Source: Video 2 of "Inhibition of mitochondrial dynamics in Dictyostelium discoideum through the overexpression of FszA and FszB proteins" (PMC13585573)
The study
The authors overexpress GFP-tagged FszA or FszB (tag at either end) in the social amoeba D. discoideum, film live cells by confocal microscopy, and score mitochondrial fission, fusion, velocity and where the tagged protein is during events.

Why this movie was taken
It illustrates how localization was scored. It shows a single AX4 cell overexpressing FszB-GFP (green; GFP structures appear as puncta). Mitochondria are red, labelled with MitoTracker CMXRos, whose uptake depends on membrane potential. Overlap of green and red looks yellow. The protein is scored as present at an event when green signal touches the red mitochondrion. Single panel, one 2-D confocal plane with a wide pinhole (4.6 AU), one image every 0.1296 s, played at actual speed; source recordings lasted 2 min. Arrows and an asterisk added by the authors mark scored events. No clock or scale bar is visible in the first and last frames.

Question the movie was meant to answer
When mitochondria divide or merge, is FszB-GFP on them or not?

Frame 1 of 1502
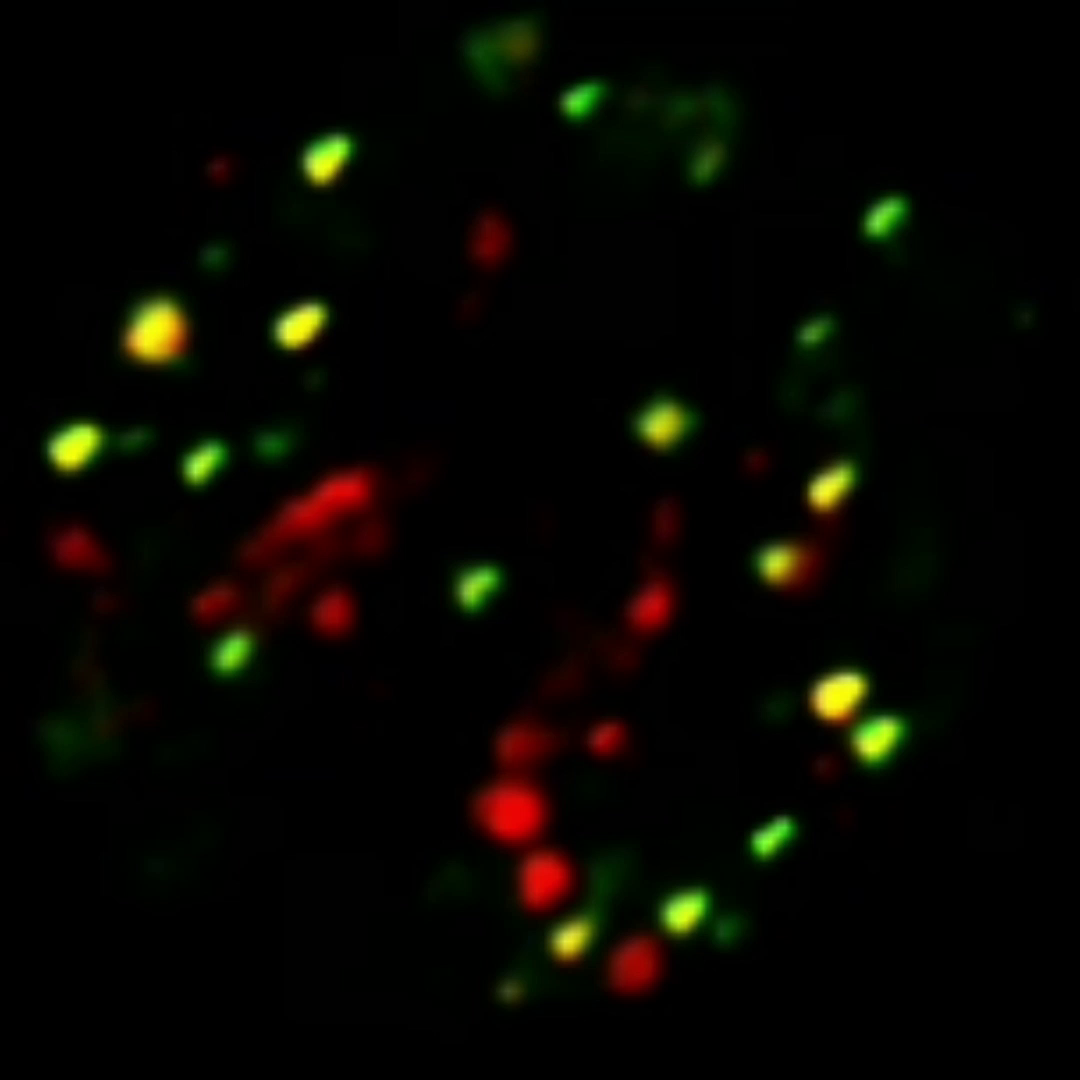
Mitochondria in this *Dictyostelium* cell supply ATP as a population that moves, divides and merges, exchanging contents and setting organelle size and number. FszB descends from bacterial FtsZ, which polymerises into a ring at the bacterial division site. Earlier work placed FszB inside *Dictyostelium* mitochondria, often in a body near one end, so it could belong to an inherited division machinery. The experiment asks whether FszB-GFP is present when mitochondria divide or fuse.

At the start, the overexpressed FszB is concentrated in many compact puncta rather than spread along every mitochondrion. Several coincide with MitoTracker, and one sits against one side of a dimmer mitochondrion. Other mitochondria, including large round ones lying nearly end to end and an elongated cluster, are well charged but show little or no detectable FszB-GFP. Conversely, some puncta carry little MitoTracker; these may be poorly polarised mitochondria or protein aggregates outside them. Overlap here cannot establish that FszB is inside, because the thick optical section can superimpose structures at different depths.

The neighbouring round mitochondria could be dividing, about to fuse, or merely touching. One frame cannot distinguish these, so no division or fusion is established yet.

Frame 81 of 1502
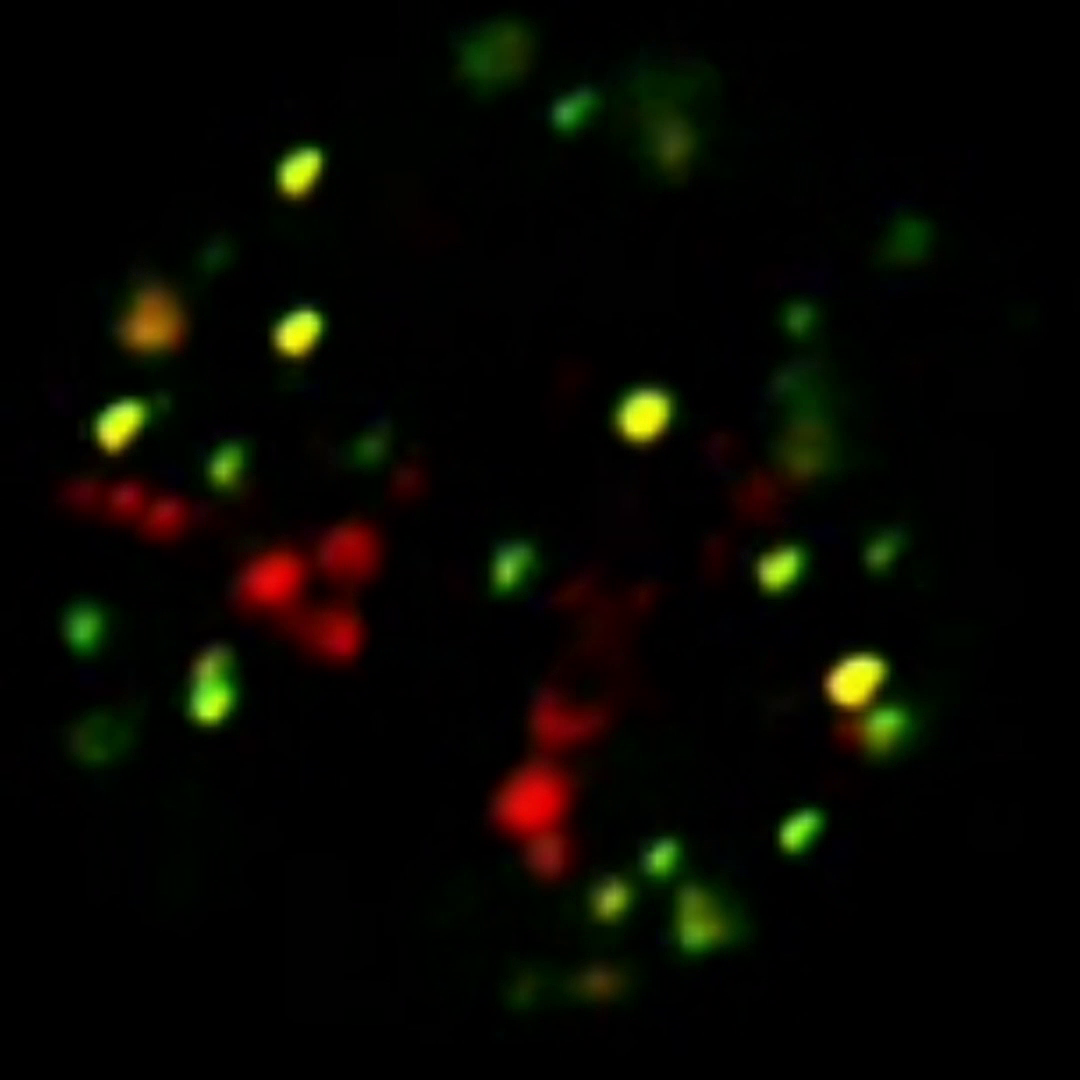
Over about 3 seconds, mitochondria without detectable FszB-GFP change shape and neighbours, probably through cytoskeletal transport, cytoplasmic flow and their own membrane mechanics. The elongated cluster gathers into three rounded lobes, and a mitochondrion near the cell's edge becomes a row of three beads, with no clean separation to show division. In the lower chain, two large round mitochondria press together until they look like one body: a candidate fusion without visible FszB, or one sliding over the other. A third round one drifts toward them and fades, probably leaving the plane.

FszB-GFP puncta mostly persist and drift only slightly. Below the cluster, a small MitoTracker-positive mitochondrion approaches a punctum and becomes a two-lobed body with it, a contact that could precede fusion. On the opposite side, two FszB-bearing mitochondria converge until only one bright body remains: possible fusion, though one may have left the plane or been hidden.

One large mitochondrion loses GFP signal faster than MitoTracker while neighbours stay bright, so general bleaching is unlikely. Its FszB focus probably turned or moved out of focus, so apparent absence is not proof of absence.

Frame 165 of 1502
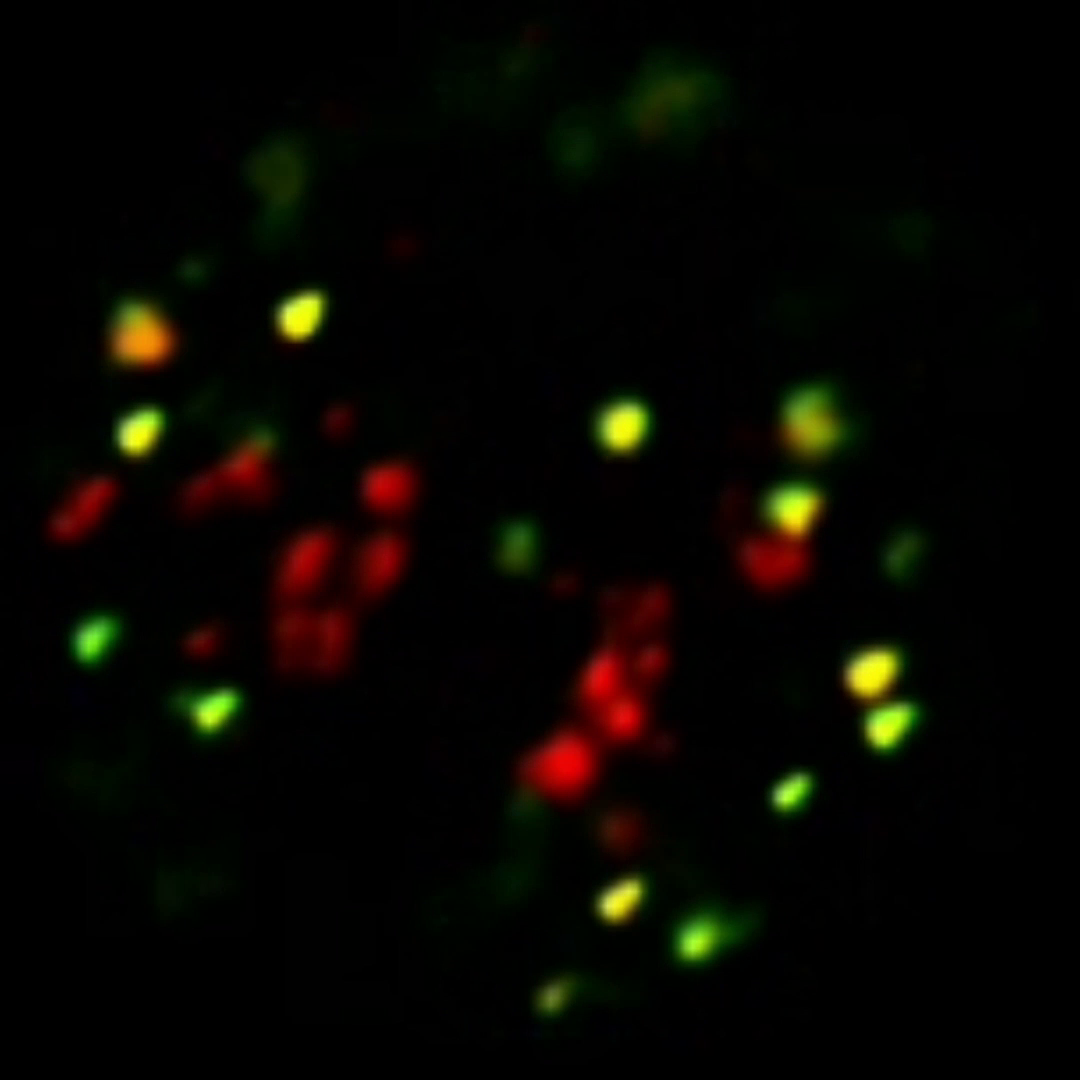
Mitochondria without detectable FszB-GFP keep remodelling over these 3 seconds. In the lower chain, a second round mitochondrion stands out again beside the large one; they briefly form one irregular body, then part, so lasting fusion of that pair is unlikely. This could be transient "kiss-and-run" fusion or two organelles rolling past each other, since no exchange of contents was measured. Just above, a curved mitochondrion resolves into two adjoining lobes, and the three-lobed cluster opens into several bodies with gaps between them. Both are candidate divisions without detectable FszB, but unfolding or separation of packed neighbours would look similar.

Near the opposite edge, a MitoTracker-positive mitochondrion meets an FszB-bearing body and stays against it for about 1.5 seconds while their orientation changes. They may be tethered, or FszB may mark one end of the same organelle.

The earlier two-lobed contact below the cluster has come apart, making lasting fusion there unlikely. A large mitochondrion now shows an FszB focus on one side, which fits the idea that such foci turn in and out of the plane.

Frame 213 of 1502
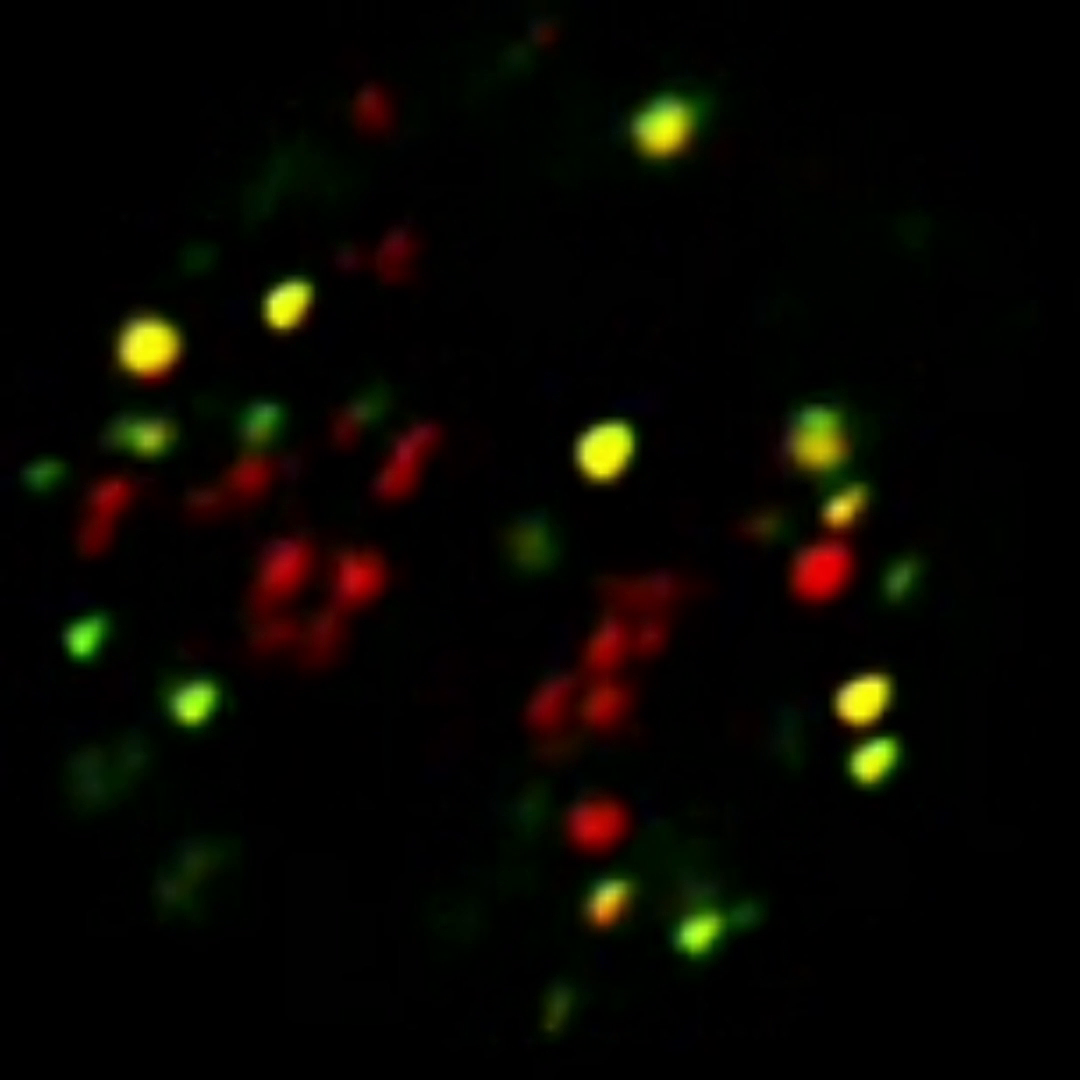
FszB-bearing bodies are now separating as well, near the cell's edge where one lay against a MitoTracker-positive mitochondrion. Within about 0.7 seconds that body resolves into two FszB-positive parts: one stays compact and well charged, while the other, with less MitoTracker, moves aside and fades. This is a candidate division with FszB-GFP present, but two overlapping bodies drifting apart would look the same. The adjoining mitochondrion rounds up and keeps no detectable FszB as its contact with the remaining body narrows, which favours separate neighbours over FszB marking one end of a single organelle.

Elsewhere, mitochondria probably move through the focal plane. In the lower chain, the large round one dims as another below it brightens with no visible connection, so content transfer is unlikely. Two FszB-bearing mitochondria sharpen and brighten while a small punctum fades away. The packed FszB-negative group opens around a central gap, consistent with loosening neighbours as much as division.

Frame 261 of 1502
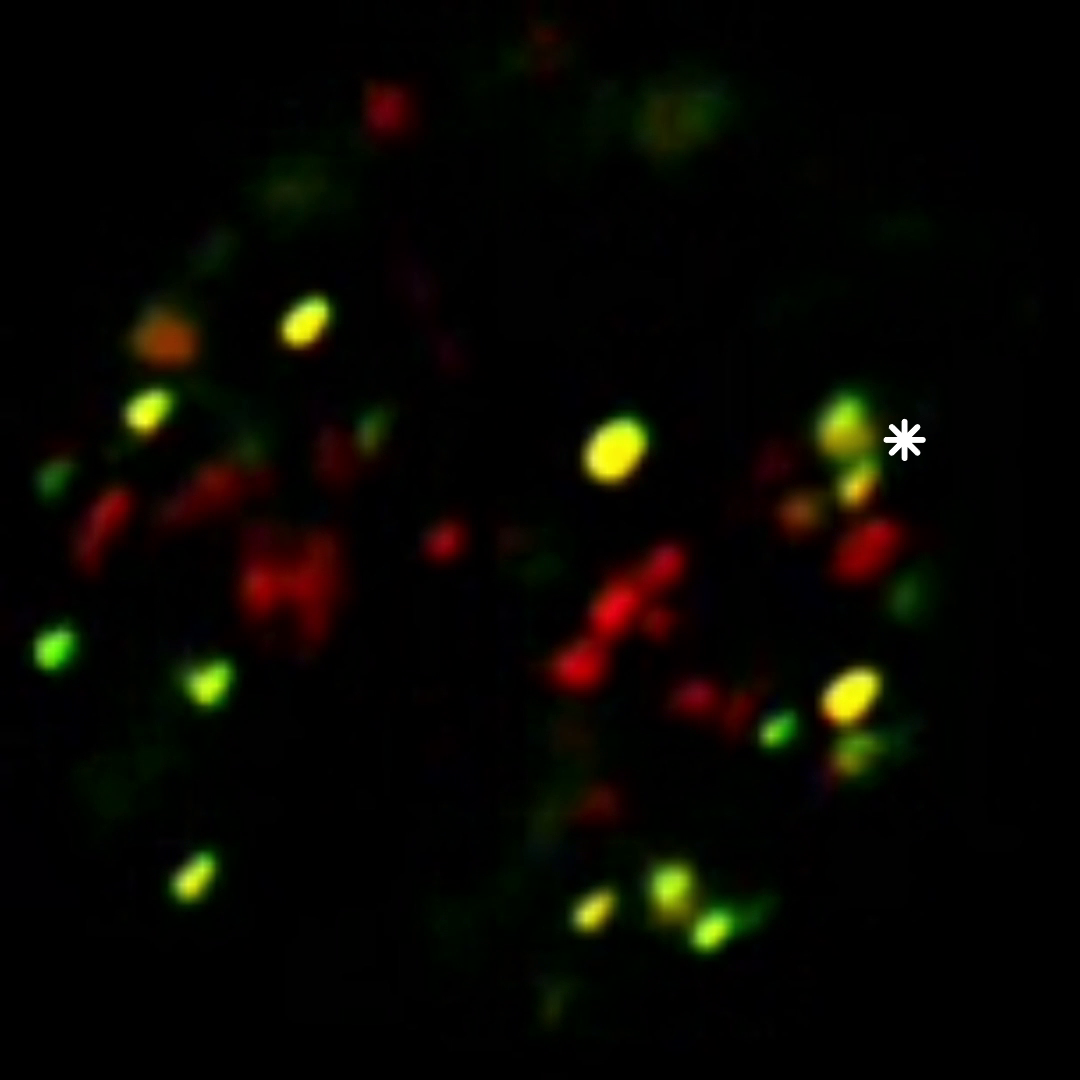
Two FszB-bearing mitochondria near the cell's edge draw together over these 1.6 seconds, and the authors' asterisk, captioned as fusion with FszB-GFP present, now marks them. The larger body and the small elongated one below it narrow their gap until their FszB-GFP signals touch, which meets the study's criterion for presence. The approach looks like docking before fusion; two bodies remain distinguishable, so merging of membranes or contents is not shown yet.

Between the central FszB-negative group and that edge, a mitochondrion enters the plane, elongates, then resolves into two dim bodies within about 1 second. This is a candidate division without detectable FszB inside, although the nearer body ends close to an FszB punctum. Overlapping neighbours separating would look similar.

On the opposite side, a large mitochondrion again loses GFP faster than MitoTracker, supporting an FszB focus confined to part of the organelle and leaving the plane. The central group lines up into a chain, probably by transport or flow.

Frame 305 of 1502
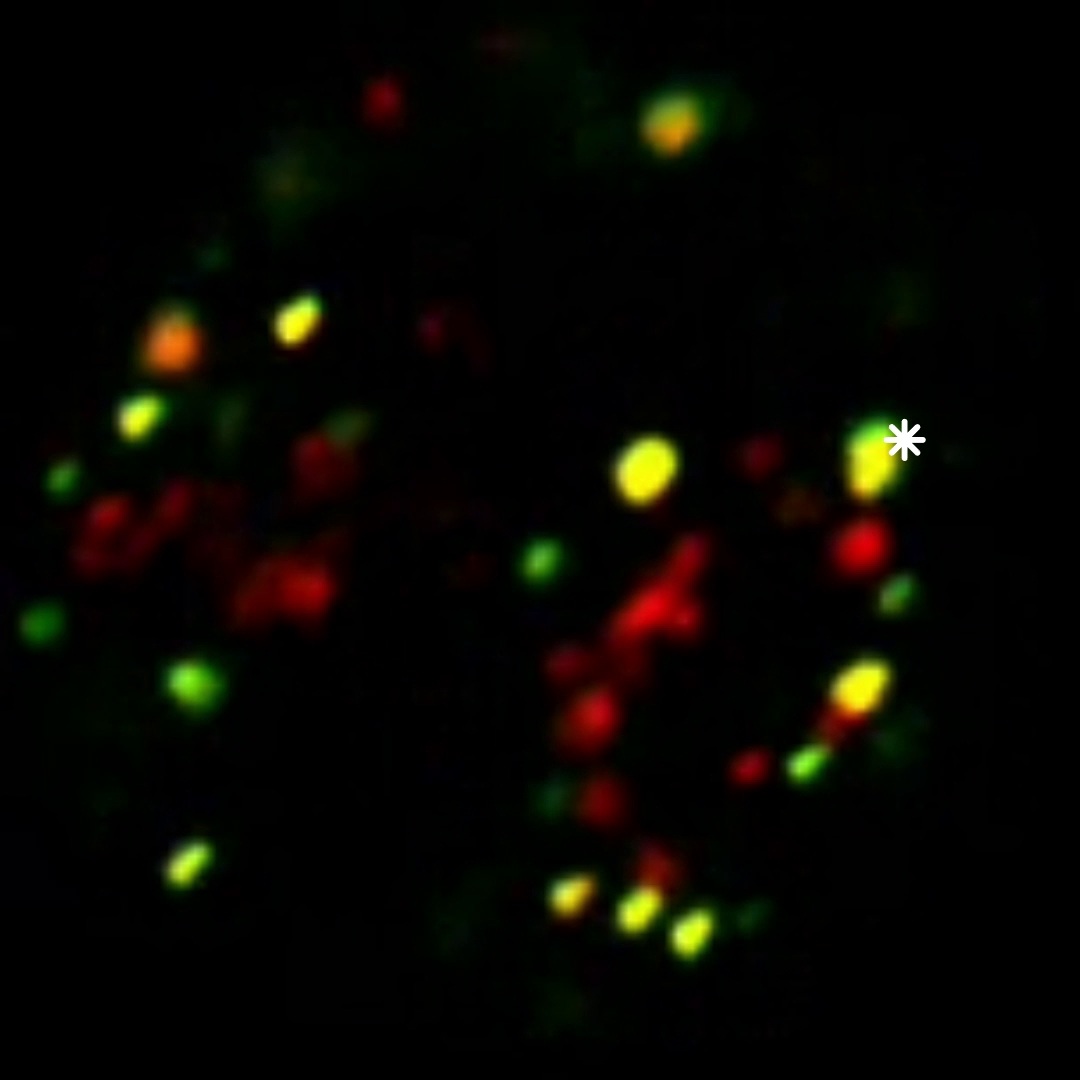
The two asterisked mitochondria fuse here by the authors' scoring: their gap closes within about 0.7 seconds, and they stay together as one continuous FszB-positive body for the next 0.8 seconds. FszB-GFP spans the contact, as the caption's "fusion with FszB-GFP present" requires. An earlier *Dictyostelium* assay, taking an image every 0.68 seconds, dismissed contacts undone by the next image as "drive by" (PMC3492061), and this one outlasts that. MitoTracker also brightens across the joined body, as mixing of contents might produce, but movement into focus would do the same, so membrane merger remains unproven.

The last note's FszB-negative candidate division now looks weaker. Its two dim parts come back together into one small rounded mitochondrion, so they either refused or were neighbours sliding into overlap. The nearby FszB punctum touches it briefly, then leaves it and approaches a larger FszB-bearing mitochondrion, from which a MitoTracker-positive extension now reaches toward the punctum. That extension could be a drawn-out tubule or a separate FszB-negative mitochondrion emerging from beneath.

The FszB-negative chain bends and tightens, while a mitochondrion below it brightens nearly in place, more like entry into the plane than a division product.

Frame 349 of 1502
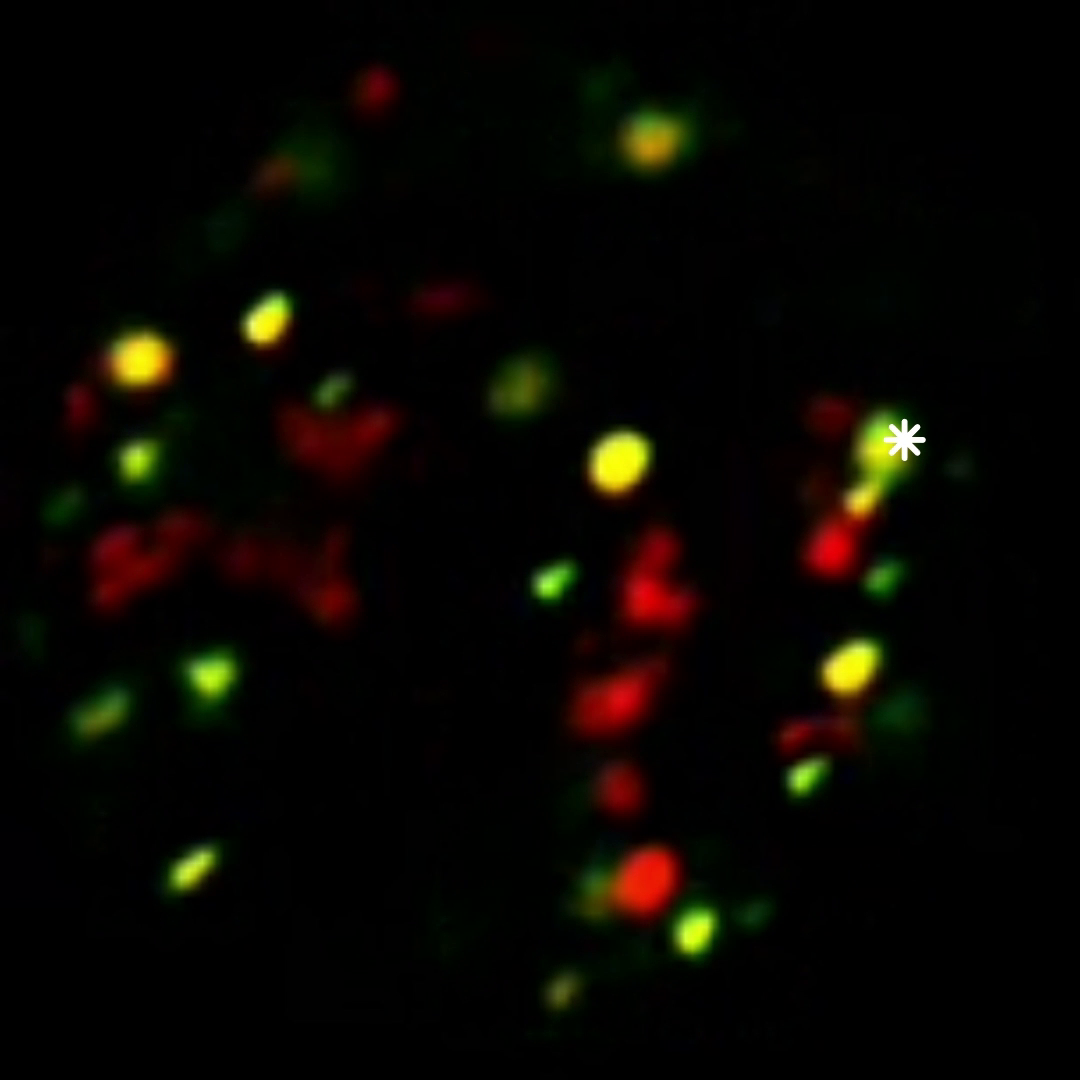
The asterisked pair now separates again, so the scored fusion was transient or never more than docking. After about 1.5 seconds as one body it lengthens and narrows at a waist, and within the next 0.7 seconds a small FszB-positive bead draws away from the larger part, still linked to it by a thin FszB-GFP-positive neck. Kiss-and-run fusion or an incomplete division would fit, as would two overlapping bodies sliding apart. The bead now touches the FszB-negative round mitochondrion, with no visible transfer of FszB.

The supposed extension is better explained as a separate FszB-negative mitochondrion: it leaves the large FszB-bearing one and meets a small MitoTracker-positive neighbour beside the punctum, a contact that could lead to fusion.

On the opposite side, a mitochondrion with little detectable FszB dims, then brightens strongly in both signals within about 0.7 seconds. That is far too fast for new protein import, so its FszB focus probably turned into the plane.

